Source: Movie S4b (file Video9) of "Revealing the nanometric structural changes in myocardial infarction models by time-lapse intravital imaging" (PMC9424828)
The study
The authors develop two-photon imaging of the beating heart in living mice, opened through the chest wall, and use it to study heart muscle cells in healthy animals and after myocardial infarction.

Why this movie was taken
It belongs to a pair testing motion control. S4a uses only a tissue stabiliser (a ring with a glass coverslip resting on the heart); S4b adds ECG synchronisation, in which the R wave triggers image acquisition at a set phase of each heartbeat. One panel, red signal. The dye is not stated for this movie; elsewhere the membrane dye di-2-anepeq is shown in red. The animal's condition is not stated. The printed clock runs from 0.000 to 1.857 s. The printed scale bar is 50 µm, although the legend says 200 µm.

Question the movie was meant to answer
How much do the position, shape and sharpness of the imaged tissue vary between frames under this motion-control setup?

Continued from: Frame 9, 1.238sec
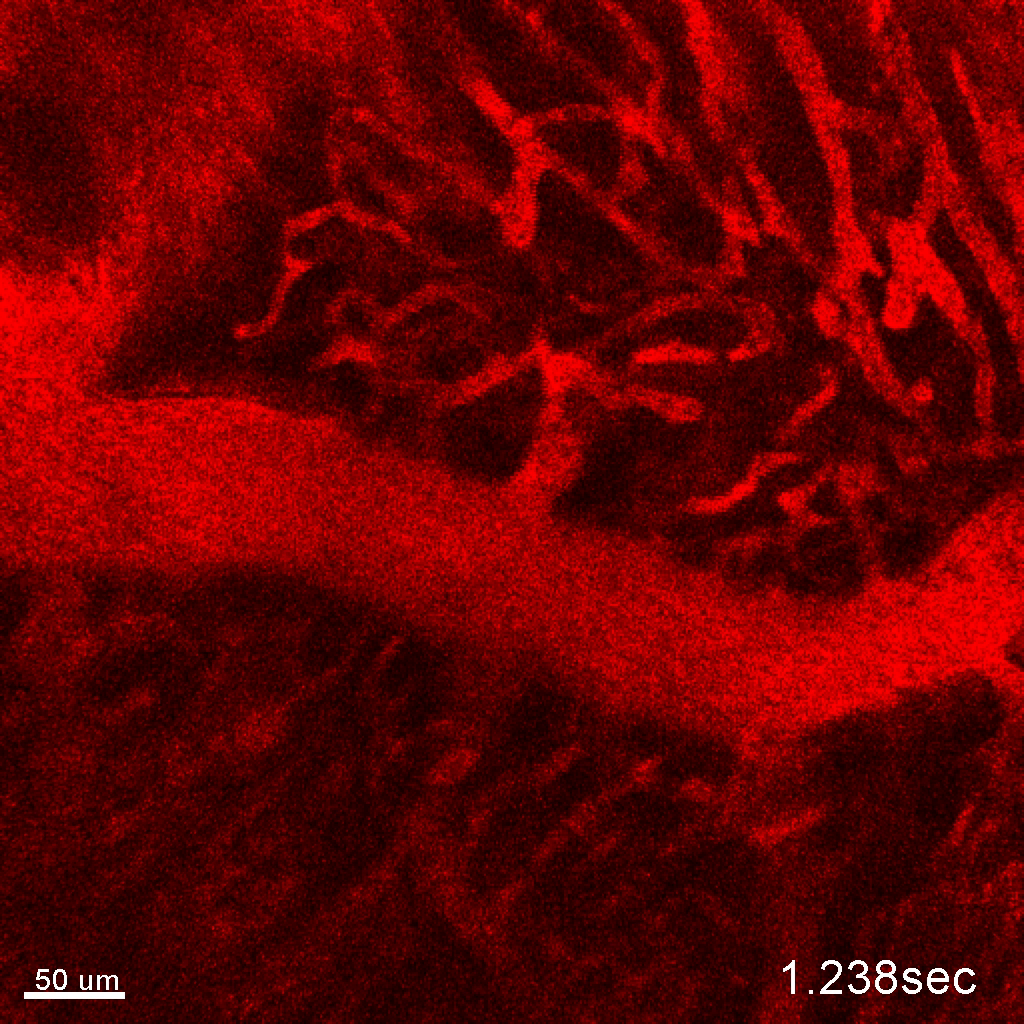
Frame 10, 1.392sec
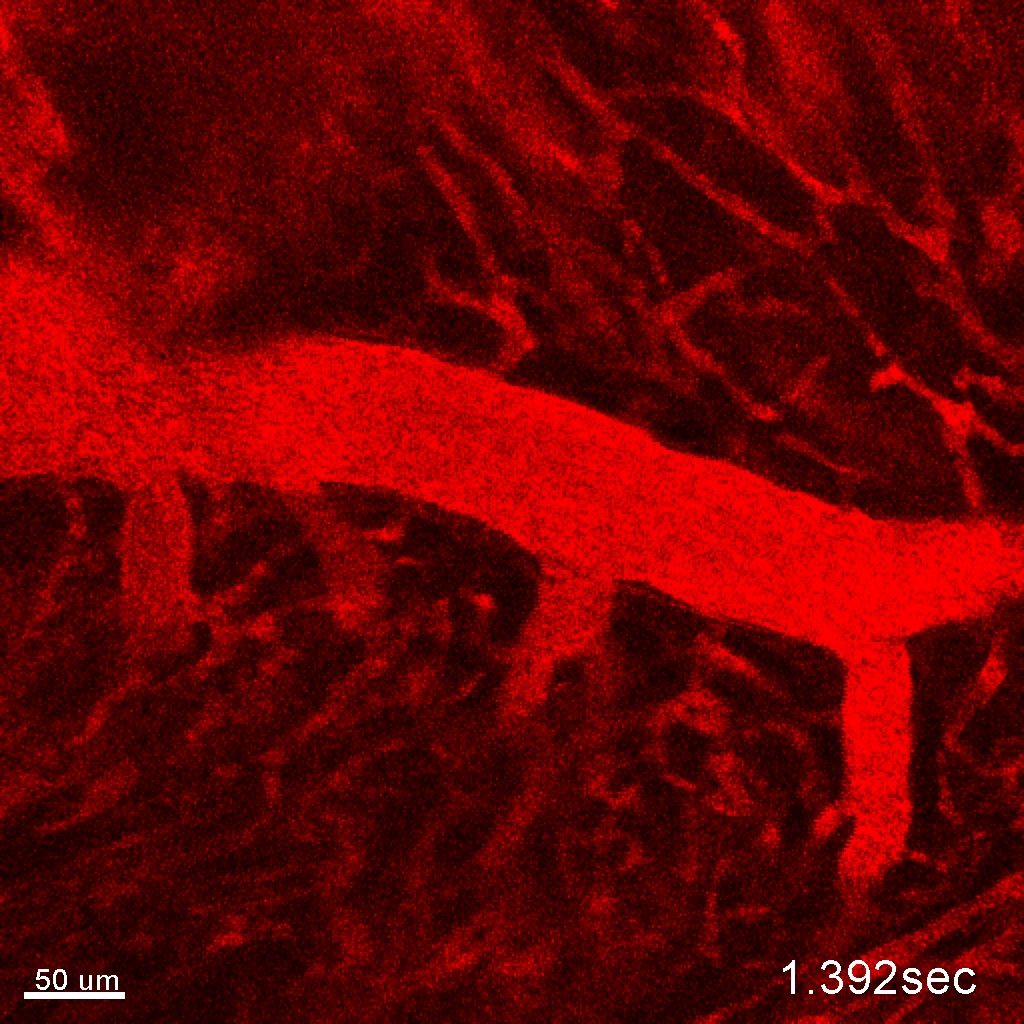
The ventricular wall is moving again, and its lower flank has swung into the imaged plane. On the printed bar the upper mesh has travelled about 45 µm, the star-shaped junction about 60 µm and the right-hand branch mouth about 70 µm, all toward the mesh and along the large vessel toward its widest lower branch. Three side branches that were indistinct a moment ago open clearly from the vessel's lower edge. Vessels cannot form in 0.15 s, and the main vessel keeps a similar calibre of about 72–81 µm, so the wall has probably shifted and changed depth or tilt rather than perfusion. Sharper borders and stronger lumen signal suggest the section now cuts the vessel closer to its core.

The tissue also appears squeezed together by 11–12% down the field, but hardly along the other axis. Contraction could contribute, but such one-sided compression is expected when the wall moves while a line-by-line scan works down the field. Crisp borders therefore do not mean the muscle was still.

The opening frames also went from indistinct to clear side branches, with movement in the same direction. The wall may be repeating an excursion, driven by breathing or by changing beat phase; settling under the stabiliser is less likely.

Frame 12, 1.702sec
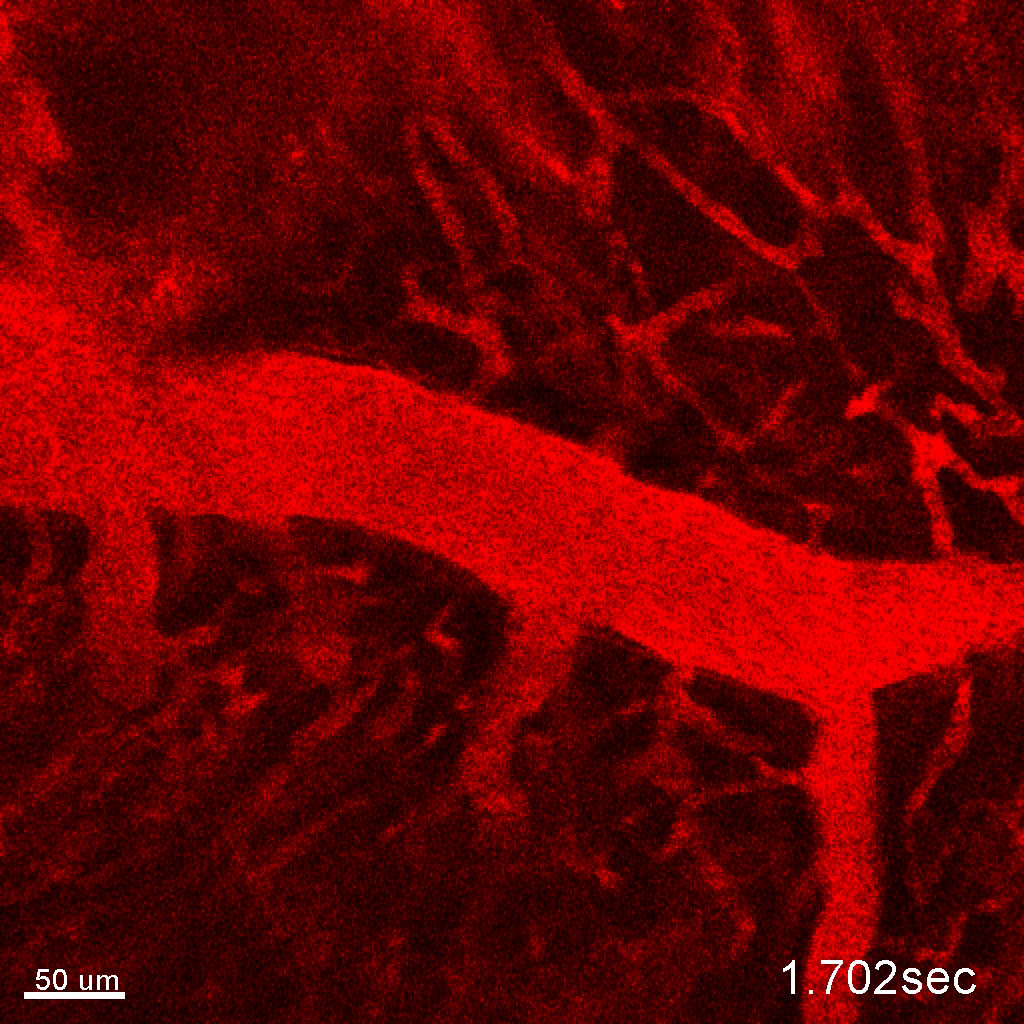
The ventricular wall is being carried back toward the lower tissue and the end where another broad vessel joins, undoing part of its last step. The large vessel moves by about 20–25 µm on the printed bar. The picture stamped 1.547 s nearly duplicates the 1.392 s one, so it is not a fresh sample, and the step may have taken less than the full 0.31 s.

This step is far from rigid. The uppermost capillary junctions shift only about 5–8 µm, but the mouth of the right-hand lower branch moves about 30 µm, so the tissue appears stretched by about 8% down the field. This largely relaxes the compression seen at 1.392 s. Real muscle lengthening could do this. Wall movement during a line-by-line scan is more likely, because the shift grows steadily down the field in one direction and spacing across it hardly changes. Vessel borders look smooth although the wall was not fully still; sharp borders alone do not prove stillness.

A capillary entering that branch is now traceable, while one in the upper mesh fades, again fitting a small tilt or depth change rather than altered perfusion. One return step cannot tell ventilation from a different beat phase.

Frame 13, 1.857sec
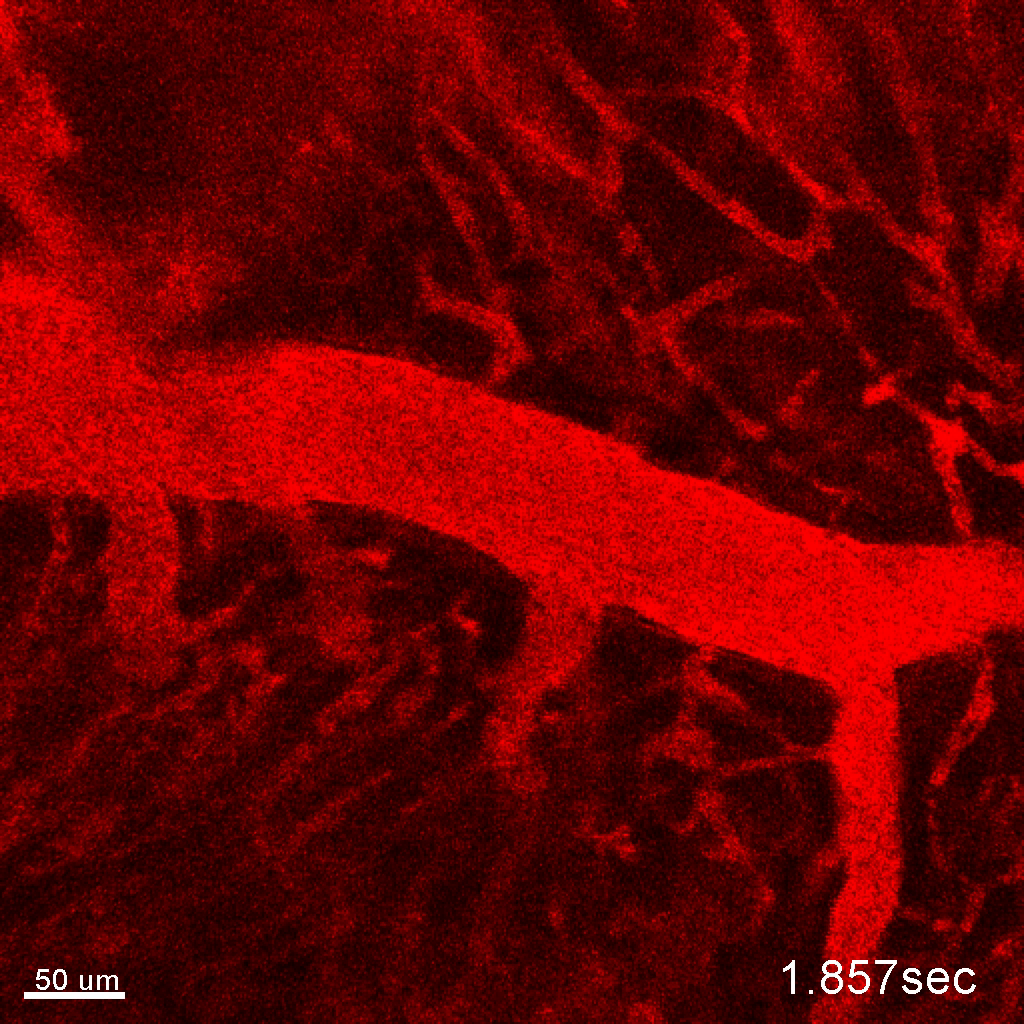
The ventricular wall has reversed, moving toward the capillary mesh and away from the end where the broad vessel joins. The right-hand lower branch's mouth travels about 15 µm by the printed bar, undoing roughly half its last step. The uppermost junctions move only about 5–7 µm, so the tissue closes up by about 3% down the field, partly reversing the earlier stretch. Elastic recoil or slight contraction could do this, but so could wall motion during the scan, which would also explain why spacing across the field hardly changes.

This quick reversal resembles the to-and-fro steps between 0.464 and 0.928 s. At 0.155 s, about one or two heartbeats, beat-phase mismatch explains it more easily than a single breath, though neither was recorded.

The vessel and branch calibres hold, while a capillary leading to the star-shaped junction becomes easier to follow, fitting a small depth shift. Overall, sharpness mostly survived, shape was distorted by up to about a tenth, position wandered by tens of micrometres and the plane was once largely lost.

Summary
The ventricular wall carries a branching coronary network through muscle that shortens, thickens and twists with every beat. The signal most likely fills the vessel lumens, leaving the muscle cells dark.

From 0.000 to 0.464 s the wall moved largely as a block, by roughly 60–75 µm on the printed bar, and the lower side branches came into the section. From 0.464 to 0.928 s it rocked to and fro by about 9–13 µm, returning within 2–4 µm at every second sample (0.464 with 0.773, 0.619 with 0.928). At 1.083 s the wall largely left the plane. By 1.238 s the large vessel was back, close to its opening calibre and 20–25 µm from its opening place, which makes emptying unlikely. At 1.392 s the lower branches were clear again; the wall stepped back at 1.702 s and partly reversed at 1.857 s, ending about 30–50 µm from the opening pose. The 0.154 and 1.547 s pictures repeat their predecessors, so only 11 samples are independent.

Ventilation, mistimed beats or both could drive this; neither was recorded. In another stabilised mouse heart, the beat moved tissue mainly sideways, by about 30 µm, and lung inflation mainly in depth, by about 10 µm (PMC6079295). By that measure the rocking suits cardiac phase and the loss of plane suits breathing. Two of the paper's muscle-cell movies, ECG-synchronised if file order holds, also lose the plane for about two or three frames every 4–6 s. That supports a slow respiratory cause, but this movie is too short to show a recurrence.

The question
The movie answers this partly. Position varies by tens of micrometres, and depth or tilt fails badly once (1.083 s). Shape usually agrees within about 3% between neighbouring samples, but 1.392 s is compressed by 11–12% relative to 1.238 s and about 5% relative to 1.857 s. This distortion runs almost only down the field, as expected from wall motion during a line-by-line scan. Sharpness is good in most frames, although smooth borders do not prove stillness.

It cannot show how much ECG triggering helps. By file order the stabiliser-only partner would be Video8, yet that network stays in plane for 6.9 s and usually moves only 2–5 µm between frames, once about 11 µm. This movie's clock is also perfectly even, whereas the intervals in a muscle-cell movie expected to be synchronised vary beat by beat. Either the pair is reversed, so that this is the stabiliser-only movie, or the recordings are not matched. Video8's clock is even too, and its magnification and region differ, so this remains open. The conflicting scale limits absolute distances.

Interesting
1. Capillaries above the large vessel run at 60–90° to the fine streaks below it (0.000, 1.392 s). When the wall left the plane (1.083 s), the sharp, probably shallower vessels of the lower tissue ran much like the upper mesh. Capillaries usually follow muscle fibres, so the section may cut layers with different fibre directions rather than two differing flanks. I am confident of the difference, moderately of its cause. A depth stack with labelled muscle membranes, in an arrested heart, would test it.

2. Dark pockets with few capillaries border the large vessel and persist across frames (0.619, 0.928, 1.857 s). They could be connective tissue around the vessel, muscle between capillaries at other depths, or optical shadow. Confidence in any one is low. Collagen imaging and post-mortem sections would separate them.

3. The large vessel appears about 5–10% narrower at 1.392 s than at 1.857 s. Contraction squeezing a thin-walled vein could do this, but most of the difference disappears when the compression of the whole field is removed, so scan distortion is more likely. Fast line scans across the vessel, with ECG and airway pressure recorded, would decide.

